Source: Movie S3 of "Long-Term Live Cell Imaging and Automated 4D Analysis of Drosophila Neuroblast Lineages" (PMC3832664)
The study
The authors dissociate brains of third-instar Drosophila larvae, plate the neural stem cells (neuroblasts) on coated glass, film them for many hours, and measure nuclei in the films by automated image analysis.

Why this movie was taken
It follows one type II neuroblast lineage in culture; a companion movie shows type I. Nuclear GFP (shown in grey) is driven by wor-Gal4 with ase-Gal80, which restricts it to type II lineages. GFP marks nuclei; when a nuclear envelope breaks down, the signal spreads through the cell and dims. Single panel, spinning-disk confocal; the methods describe maximum projections of deconvolved stacks with 1 µm steps, one stack every 3 min. Scale bar 10 µm. The printed clock runs only to 8.82 s (0.03 s per frame), so it does not match the stated interval and should not be read as real time. The coloured "Time" bar is only a progress marker.

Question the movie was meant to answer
How do a type II neuroblast and any cells it produces behave in culture over time, including whether and when they divide and how daughter sizes compare?

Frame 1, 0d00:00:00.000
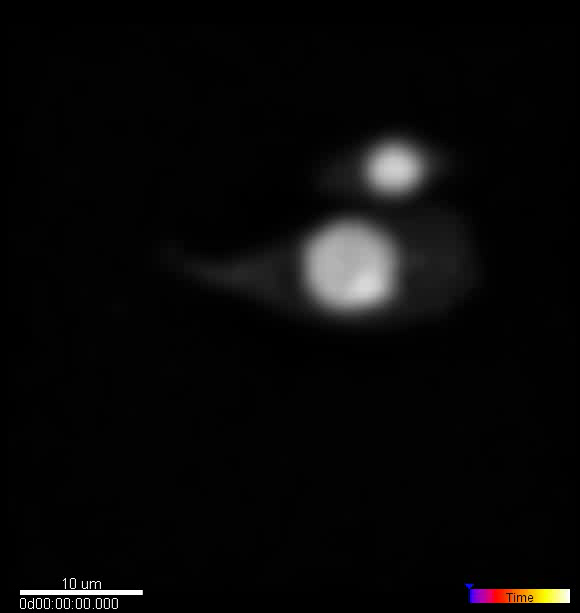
A type II neuroblast is a larval brain stem cell that divides asymmetrically. From other work, it renews itself and buds off a small intermediate neural progenitor (INP), which lacks Asense at first, matures over several hours, and then divides a few times to produce ganglion mother cells, whose division yields neurons or glia. This two-step amplification gives type II lineages more progeny than type I. Here the cells are isolated from the brain and its glial niche, so the film tests how much of that program, including division timing and unequal daughter size, they can run on their own.

Both labelled cells are in interphase: the GFP is concentrated in round, well-bounded nuclei, so their envelopes are intact. The larger nucleus, about 7 µm across, probably belongs to the neuroblast. Its faint cytoplasm forms a broad body on one side and tapers into a process on the other, perhaps an attachment to the glass. The neighbouring nucleus, about 4.5 µm, suits a smaller progeny cell, perhaps an INP, though its birth was not filmed. The brighter patch at the large nucleus's edge could be a second small nucleus overlapping in projection, or uneven GFP within the nucleus.

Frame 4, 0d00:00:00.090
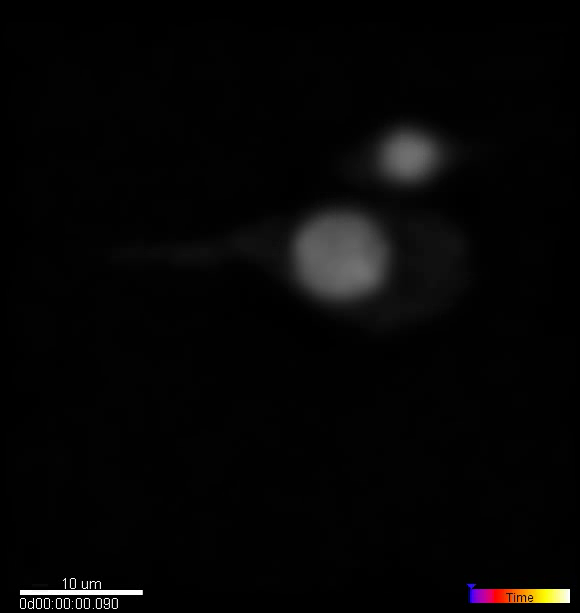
Both cells remain in interphase while the large cell, probably the neuroblast, reshapes its cytoplasm. Its process bends one way and then the other, finally reaching about 4 µm farther from the nucleus and becoming thinner and straighter. The bending argues against my suggestion that it is stuck to the glass along its length, though its tip or base could still be anchored. Actin-driven protrusion probably powers this, with microtubules possibly supporting the process, but neither is labelled here.

The GFP dims in both nuclei together, yet their edges stay well defined and the cytoplasm dims rather than filling with signal. That is not envelope breakdown; shared dimming points to bleaching or a change in image scaling rather than a cell-cycle step. The bright patch stays at the same nuclear edge but stands out less, so an overlapping small nucleus and uneven GFP both remain possible.

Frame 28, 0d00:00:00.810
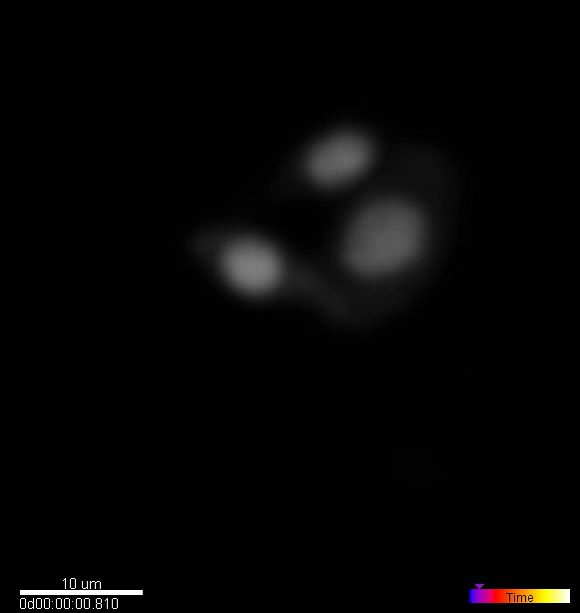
The large cell divides asymmetrically, confirming it as the neuroblast. It withdraws its long process and rounds up to about 11.5 µm, then its nuclear envelope stops holding GFP, which spreads dimly through the whole cell within one frame. In fly neuroblasts the nuclear pores come apart while a fenestrated envelope and lamina persist (PMC8491657), so the spread reports a lost barrier, not necessarily a lost envelope. A darker centre probably marks the spindle and chromosomes excluding GFP. Cytokinesis then yields a daughter about 6.5 µm across beside a neuroblast of roughly 10 µm. In neuroblasts generally, polarity proteins bias the spindle and cortical myosin to place the furrow off-centre; neither is labelled here.

Both daughters re-import GFP into nuclei that reach about 4.5 and 6.3 µm, the smaller brightening sooner. It is probably a newborn immature INP. A cytoplasmic strand still joins them, so abscission may be incomplete. If each frame is one 3-min stack, about 20 min pass from GFP release to two visible nuclei.

The older small cell stays in interphase, its nucleus stretching temporarily as it moves closer to the pair. The bright patch shifted sides and left no separate nucleus when GFP spread, so it was probably uneven GFP within the neuroblast nucleus.

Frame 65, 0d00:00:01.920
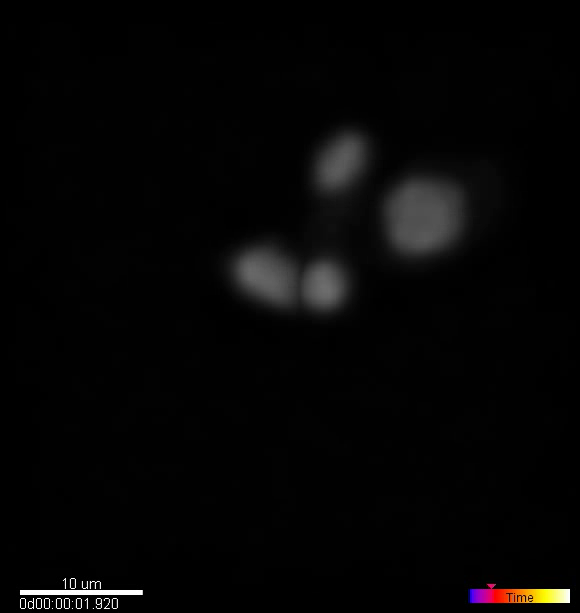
The neuroblast completes a second asymmetric division, so in culture it renews itself and re-enters the cycle without its niche. Its nucleus stays intact at first, then the cell rounds to about 10 µm and GFP spreads through it as the envelope barrier fails. Both neighbouring nuclei flatten on the side facing it, probably because the stiff mitotic cortex presses on them. The new small daughter, probably another immature INP, lies beside the presumed first-born daughter, suggesting that the division axis is roughly retained. Larval neuroblasts keep their axis even in primary culture, partly through the apical centrosome and microtubules and partly through a cue from the last-born daughter (PMC6138640); none of these is labelled here.

The small daughter's nucleus again brightens first, then stays just under 4 µm, while the neuroblast's re-imports GFP and swells to about 6 µm. At 3 min per frame, about 93 min separate the two mitoses, close to the 45-90 min reported for neuroblasts (PMC8491657).

Neither older small cell divides; both keep intact nuclei. That suits INPs still maturing, but does not prove their identity.

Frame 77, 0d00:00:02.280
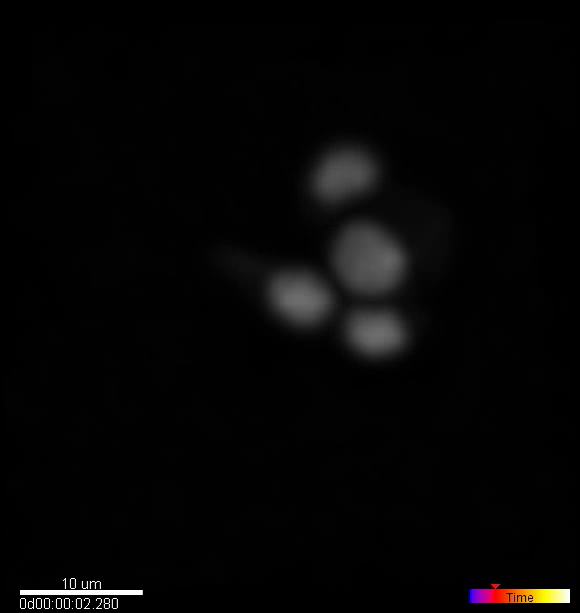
All four cells stay in interphase while the clone draws together. Every nucleus keeps a sharp edge, so no envelope breaks down over what would be about 36 min at 3 min per frame. The neuroblast is probably growing towards its next division, although its nucleus has levelled off near 5.6 µm, smaller than before its earlier divisions.

The neuroblast nucleus ends about 6-7 µm, centre to centre, from each small nucleus; the presumed first-born daughter had been about 14 µm away. Adhesion and actomyosin contractility could drive this regrouping, but neither is labelled. Faint neuroblast cytoplasm lies mostly on the side away from these two daughters, so its nucleus sits off-centre.

The newest daughter's nucleus pulls away from its presumed sister's and lengthens to about 5 µm, which may be post-mitotic growth or stretching as the cell moves. The presumed first-born extends a roughly 4 µm process away from the neuroblast, so small progeny can also protrude. A bright patch again appears at the neuroblast nucleus's edge, fitting uneven nuclear GFP.

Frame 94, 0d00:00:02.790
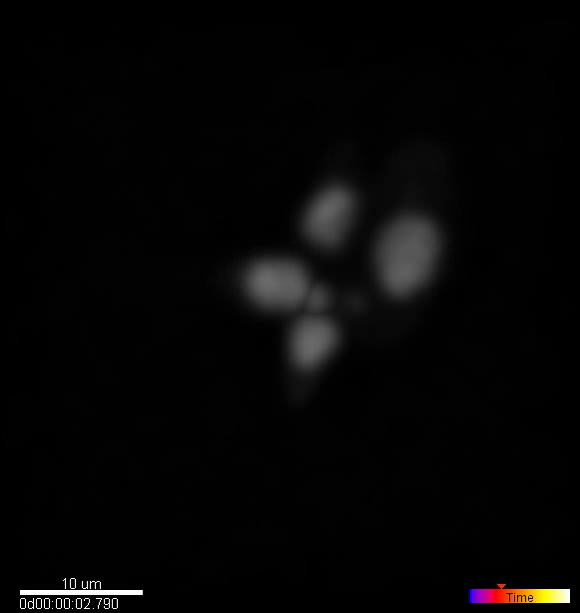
The neuroblast divides asymmetrically a third time, so its last interphase nucleus was close to mitosis rather than early in growth. Its envelope breaks down, the cell rounds to about 10 µm, and a small daughter is already re-importing GFP within about 18 min at 3 min per frame. That daughter appears between the two presumed earlier daughters, supporting a retained division axis, while the neuroblast's own nucleus re-forms on the far side and regrows to about 5.6 µm.

The newborn's nucleus recovers first but is then overtaken: it stays dim near 3 µm, then appears only about 2 µm wide, and a fainter spot appears some 3 µm away, toward the neuroblast. Earlier daughters reached 4-5 µm, so this one may be failing, with its nucleus condensing or fragmenting; nuclear deformation between its neighbours or a partial exit from the imaged depth could look similar.

The three older small cells stay in interphase. Their nuclei deform as the group rearranges, and one presumed daughter extends a short process outward.

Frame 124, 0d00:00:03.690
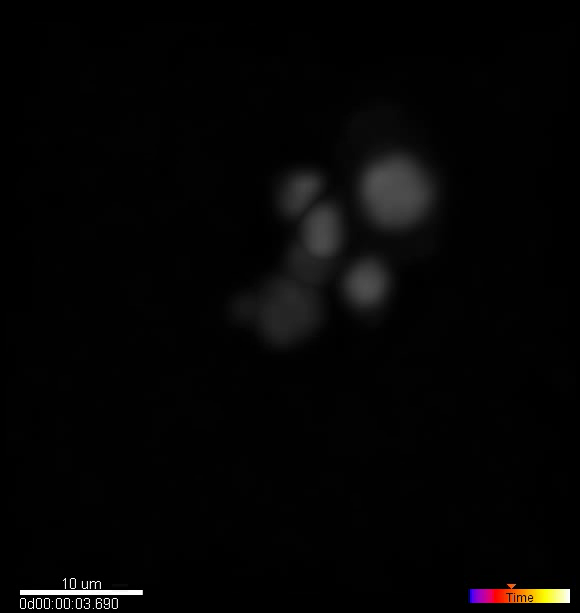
The neuroblast divides asymmetrically a fourth time, and soon afterwards one of the older small cells enters mitosis too. The neuroblast rounds to about 10 µm as its envelope barrier fails, then re-forms a 5.6 µm nucleus. Its daughter, born on the side facing the older progeny, recovers GFP first and holds a nucleus near 4 µm, so cycling and division polarity persist.

Near the end, the older cell that can be followed as the presumed first-born daughter loses its bounded nucleus within one 3-min step, and GFP turns dim and diffuse across a body of about 6 µm while other nuclei stay bright. That suits envelope breakdown in an INP that has just matured, about 5 h after its birth, somewhat sooner than the 6-8 h reported for INP commitment (PMC8657492). The faint smaller patches beside it could be an unequal daughter, a bleb or a process, so completed division is not shown. A dying cell losing its GFP would look similar.

The undersized third daughter's nucleus returns as a bounded spot of about 2.5-3 µm several times as it slides around its neighbour, so failure is now less likely than crowding or overlap.

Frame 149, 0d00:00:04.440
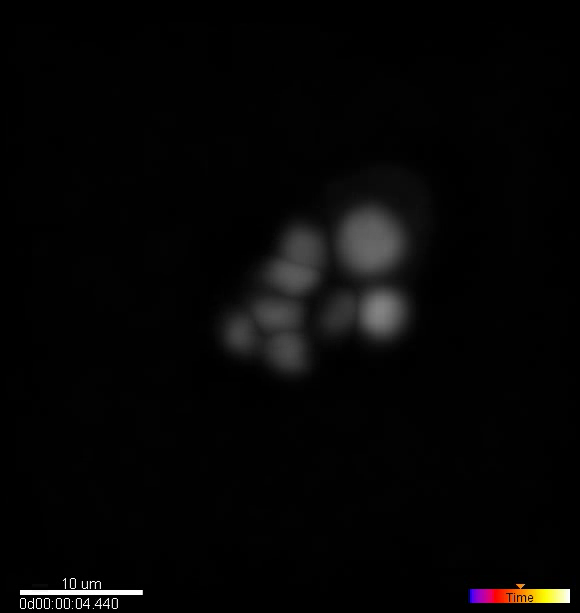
The lineage now amplifies on two levels: an intermediate progenitor probably completes its own division, and the neuroblast divides asymmetrically a fifth time. The dim body left by the first-born daughter's envelope breakdown is replaced by compact GFP-bearing nuclei of about 3-4 µm, and separable small nuclei rise to six, one more than before. That favours mitosis over death, and suits a matured INP, although overlap hides which nuclei are sisters.

The neuroblast then rounds to about 10 µm as GFP spreads through it. It rebuilds a roughly 5.3 µm nucleus within about 36 min at 3 min per frame, while a second small nucleus appears beside the fourth daughter. The brighter of these two may be the newborn re-importing GFP first, but the pair slide past each other, so their identities are unsure. Budding again faces the older progeny.

About 6 min before the neuroblast's own mitosis, another small cell, probably the second-born daughter at just over 4 h old, turns dim and diffuse. It stays so for some 15 min, as long as the other mitoses here, and then a compact nucleus reappears while a second dim patch shows briefly on the far side of its group. This is probably a second INP mitosis, but the final seven small nuclei do not yet show an extra daughter.

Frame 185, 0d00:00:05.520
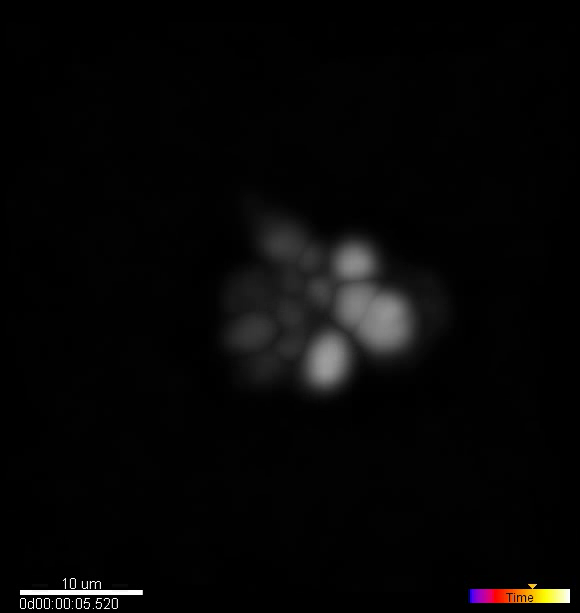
The neuroblast divides asymmetrically a sixth time, and several older progeny then enter mitosis in quick succession, so both tiers of the lineage now proliferate. Before this, one group of older cells resolves a fourth, small nucleus, the product missing from the probable second INP mitosis. The neuroblast then rounds to about 10 µm with its envelope barrier lost and re-forms a nucleus near 5 µm. Its daughter, facing older progeny, steadily brightens in a nucleus of 3-4 µm.

Soon afterwards, both nuclei of one older pair give way to broad, dim bodies within the same 3-min step, and at least two cells of the other older group follow within about 25 min. By the end, the six or so older nuclei have become about eight or nine faint ones, some near 4 µm and others near 2 µm. That suits matured INPs dividing unequally into a renewed INP and a ganglion mother cell, but sister pairs are unresolved and fragments from a dying cell remain possible. One faint, broad body may still be mitotic.

The three youngest daughters stay bright and undivided. Older cells' faintness probably reflects Asense-linked Gal80 silencing the driver, plus GFP dilution by division.

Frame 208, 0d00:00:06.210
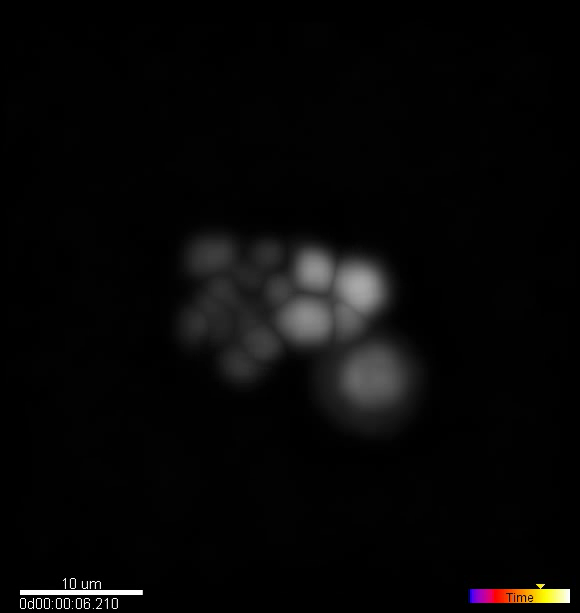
The neuroblast divides asymmetrically a seventh time, still cycling after hours without its niche. Its nucleus is bounded and bright just before mitosis, then GFP spreads through the cell as the envelope breaks down. The dim body, about 9-10 µm across, emerges from beside its progeny with its narrower end facing them, so the neuroblast was probably pushed or squeezed out as it rounded and cleaved. It rebuilds a nucleus of about 5.5 µm, all within roughly 33 min at 3 min per frame.

A dim nucleus of about 3 µm appears between the neuroblast and the bright daughters. It is probably the newborn, budded toward older progeny again, though this time it is not clearly ahead of its sister in re-importing GFP.

The three previous bright daughters remain undivided, fitting INPs still maturing. Among the older, fainter progeny, the broad body that might have been mitotic gives way to compact nuclei. That favours completed INP division over death, but overlap still prevents sister pairing and a firm count.

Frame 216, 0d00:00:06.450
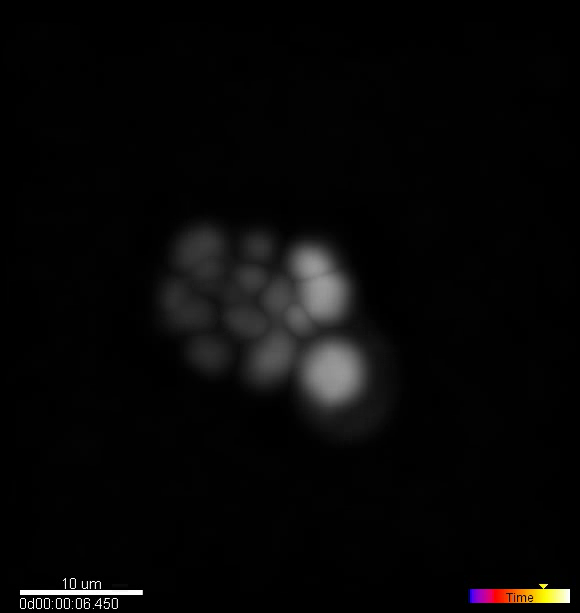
One of the three bright daughters now divides unequally, giving the clearest view yet of an INP acting as a progenitor. The daughter nearest the older progeny has a nucleus of about 4.5 µm, which dims until GFP fills a broad body, showing envelope breakdown. That body lengthens, and two nuclei re-form in its place: one near 4 µm beside the neuroblast and a fainter one of about 2-2.5 µm on the opposite side. The larger is probably the renewed INP and the smaller a ganglion mother cell. At 3 min per frame, this takes about 20 min.

The neuroblast re-enters interphase, clearing GFP from its cytoplasm as its 5.5 µm nucleus brightens. It settles back against the clone, its nucleus toward the progeny.

The newborn brightens and briefly stays near 3 µm, supporting its identity, but then appears only about 2 µm wide, wedged between neighbours. Compression, overlap or early failure could each explain this. The other two bright daughters stay undivided.

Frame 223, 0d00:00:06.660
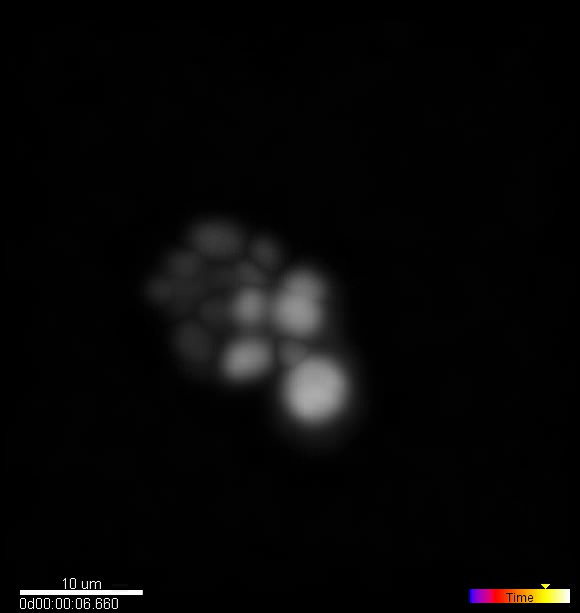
The INP that just divided completes its exit from mitosis: both sister nuclei brighten within about 21 min at 3 min per frame, as expected when rebuilt envelopes re-import GFP. The nucleus of the probable renewed INP stays near 4 µm and sharpens at its edge, while the probable ganglion mother cell's reaches about 2.5-3 µm. Their size difference persists, which strengthens the case for an unequal division, though fate is not labelled.

The neuroblast stays in interphase, with an intact nucleus of about 5.5 µm and a fading cytoplasmic halo. Its newborn daughter's nucleus dims, briefly reappears at about 2.5 µm, then dims again between neighbours. This argues for overlap or compression over steady shrinkage, but early failure remains possible.

The other two bright daughters remain undivided, sliding over each other in projection. Among the older progeny, one central nucleus of about 3.5 µm becomes faint and poorly bounded. It may be entering mitosis or lying under neighbours.

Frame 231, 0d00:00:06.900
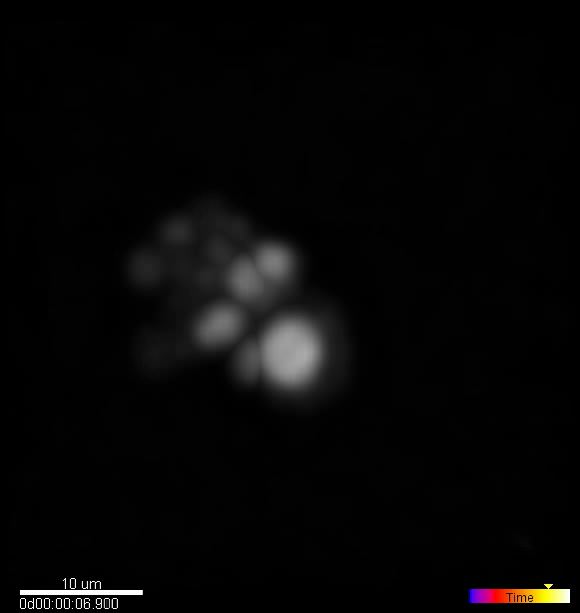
A second bright daughter enters mitosis soon after its neighbour finished, so these progeny are maturing into dividing INPs at staggered times. Its compact nucleus gives way within a frame or two to a broad, dim body about 5-6 µm across as GFP spreads through the cell. The third bright daughter's nucleus stays sharp against this body, then loses its own outline inside it; it may also have entered mitosis or be hidden by overlap. By the end two nuclei near 3-3.5 µm lie here with a dimmer patch beside them. Nuclei are therefore re-forming, but one may be the earlier probable ganglion mother cell, so sister pairs and division asymmetry are unresolved.

The neuroblast stays in interphase with an intact nucleus. Its newborn's nucleus brightens, vanishes, then reappears about 2.5-3 µm wide at the neuroblast's side, making early failure less likely.

Two older progeny, at opposite edges of the clone, also become broad and faint. This suits further INP mitoses, but their weak GFP prevents confirmation.

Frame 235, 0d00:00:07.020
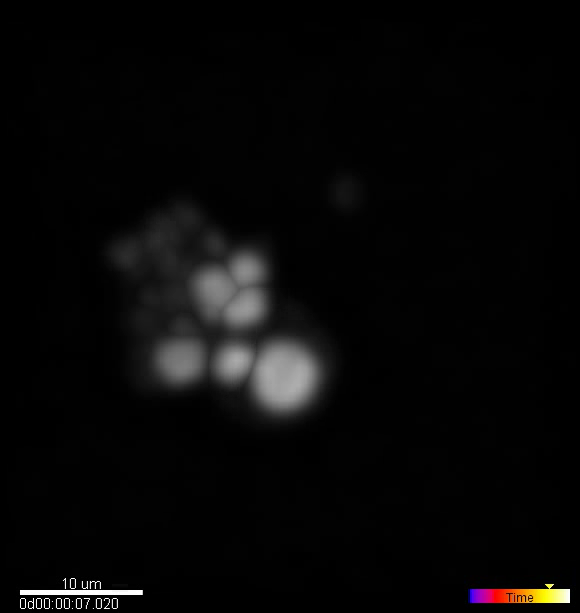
The neuroblast's seventh daughter now looks like a healthy interphase cell, and the progenitor group beside it is completing its exit from mitosis. The newborn's nucleus grows from a dim 2.5 µm to a bright, sharply bounded one of about 3.3 µm, most of it in the last 6 min at 3 min per frame. Continued GFP import would do this, though a late jump also suggests movement into better view. Either way, early failure, which I had kept open, is now unlikely.

In the progenitor group, the dim patch gives way abruptly to a third compact nucleus, so three lie tightly packed at roughly 3-4 µm. This suits an INP sister rebuilding its envelope, but the third bright daughter, which had lost its outline, could simply be re-emerging. Pairing and division asymmetry remain unresolved.

The neuroblast stays in interphase, its nucleus intact at about 5.5 µm. Among the older progeny, the two broad, dim bodies at opposite edges of the clone give way to small compact nuclei, so both cells probably completed INP divisions, although their sisters are too faint to pair.

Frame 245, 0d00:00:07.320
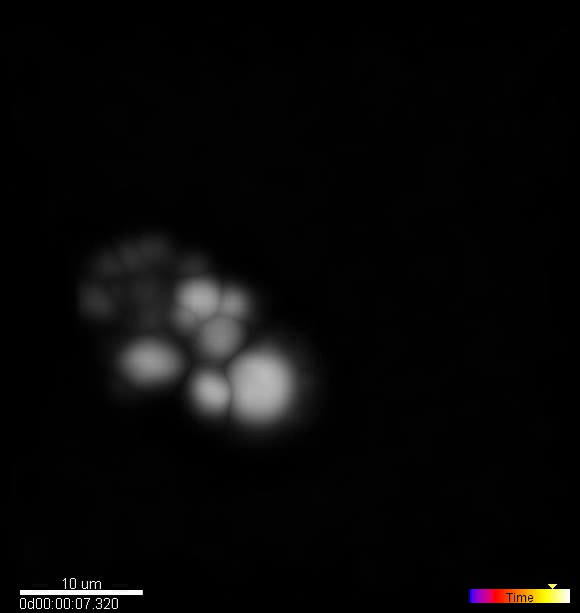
The progenitor group now resolves into four interphase nuclei, as expected from one completed INP division plus two cells that joined it. A small nucleus, about 2-2.5 µm, comes out from behind a larger one on the side facing the older progeny. Two nuclei are now near 3.5 µm and two near 2.5 µm. The group showed no new envelope breakdown, so this cell was probably uncovered by rearrangement rather than newly born. The fifth bright progeny nucleus, about 4-5 µm long, lies apart. It is the larger sister from the first unequal division among these bright cells, the probable renewed INP, which has kept its nucleus since it re-formed beside the neuroblast. The four packed nuclei therefore best fit that INP's small sister, the two products of the second bright daughter, and the third bright daughter, which was hidden earlier rather than divided; which nucleus is which remains uncertain.

The neuroblast stays in interphase, its nucleus near 5.5 µm. At 3 min per frame, just over two hours have passed since its seventh division, against an average cycle of about 1.5 h, so its cycle is slowing. The clone draws closer around it, and the newborn's intact nucleus flattens against its side, suggesting close packing.

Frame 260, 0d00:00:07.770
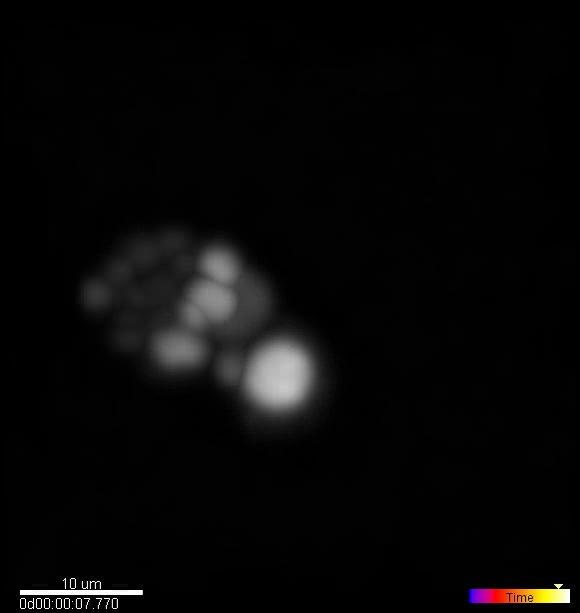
A progenitor in the packed group enters mitosis, so the second tier of the lineage is still proliferating. The nucleus of the group's cell nearest the neuroblast stays compact, near 3.5-4 µm, until almost the end. Within at most 9 min at 3 min per frame, it is replaced by a dim, smooth body about 6 µm across, as expected when the envelope breaks down and GFP fills a rounding cell. It is not the renewed INP of the first unequal division, which lies apart with an intact nucleus. It could be the third bright daughter in its first division, about 4.5 h after its birth, or a renewed INP dividing again about 1.5 h after the second bright daughter split. Its nucleus was the brightest in the group beforehand, which mildly favours a cell that had not yet shared its GFP with a sister. Its three neighbours keep intact nuclei.

The neuroblast remains in interphase nearly 3 h after its seventh division, its nucleus no larger at about 5.5 µm, strengthening the case that its cycle is slowing.

The newborn's nucleus alternately dims and returns, ending dim. Vertical movement is likelier than a cell-cycle change, since bright recovery argues against steady degeneration.

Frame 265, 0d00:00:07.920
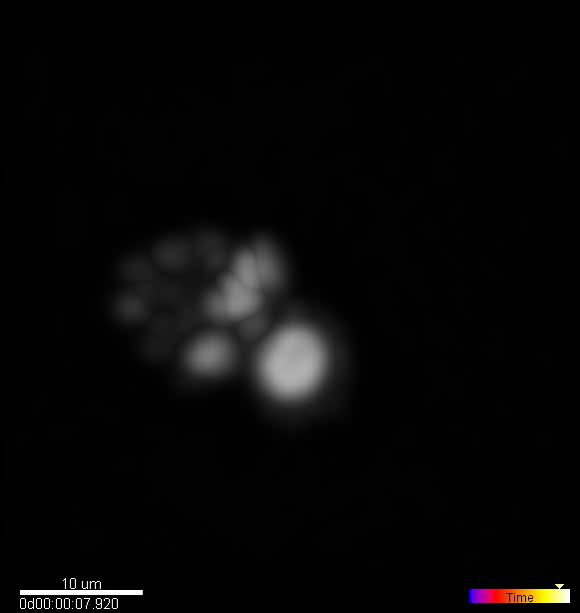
The progenitor that had entered mitosis now divides, apparently unequally. Within one 3-min step its dim body, about 6 µm across, separates into two dim patches: one against the outer edge of the progenitor group, the other between that group and the neuroblast. Splitting in opposite directions suits anaphase and cytokinesis, although neither spindle nor furrow is labelled. Over the next 12 min or so the outer patch brightens into a bounded nucleus of about 2 by 4 µm, elongated along its neighbour, as expected when a rebuilt envelope re-imports GFP in a crowded cell. The inner one stays dimmer, near 2.5 µm. They are probably the renewed INP and a ganglion mother cell, but overlap could exaggerate the difference.

The neuroblast's newborn daughter reappears brightly once beside the neuroblast, separate from the inner patch, then is lost from view again. This supports movement or overlap over degeneration.

The neuroblast remains in interphase, its nucleus still near 5.5 µm, just over 3 h after its last division.

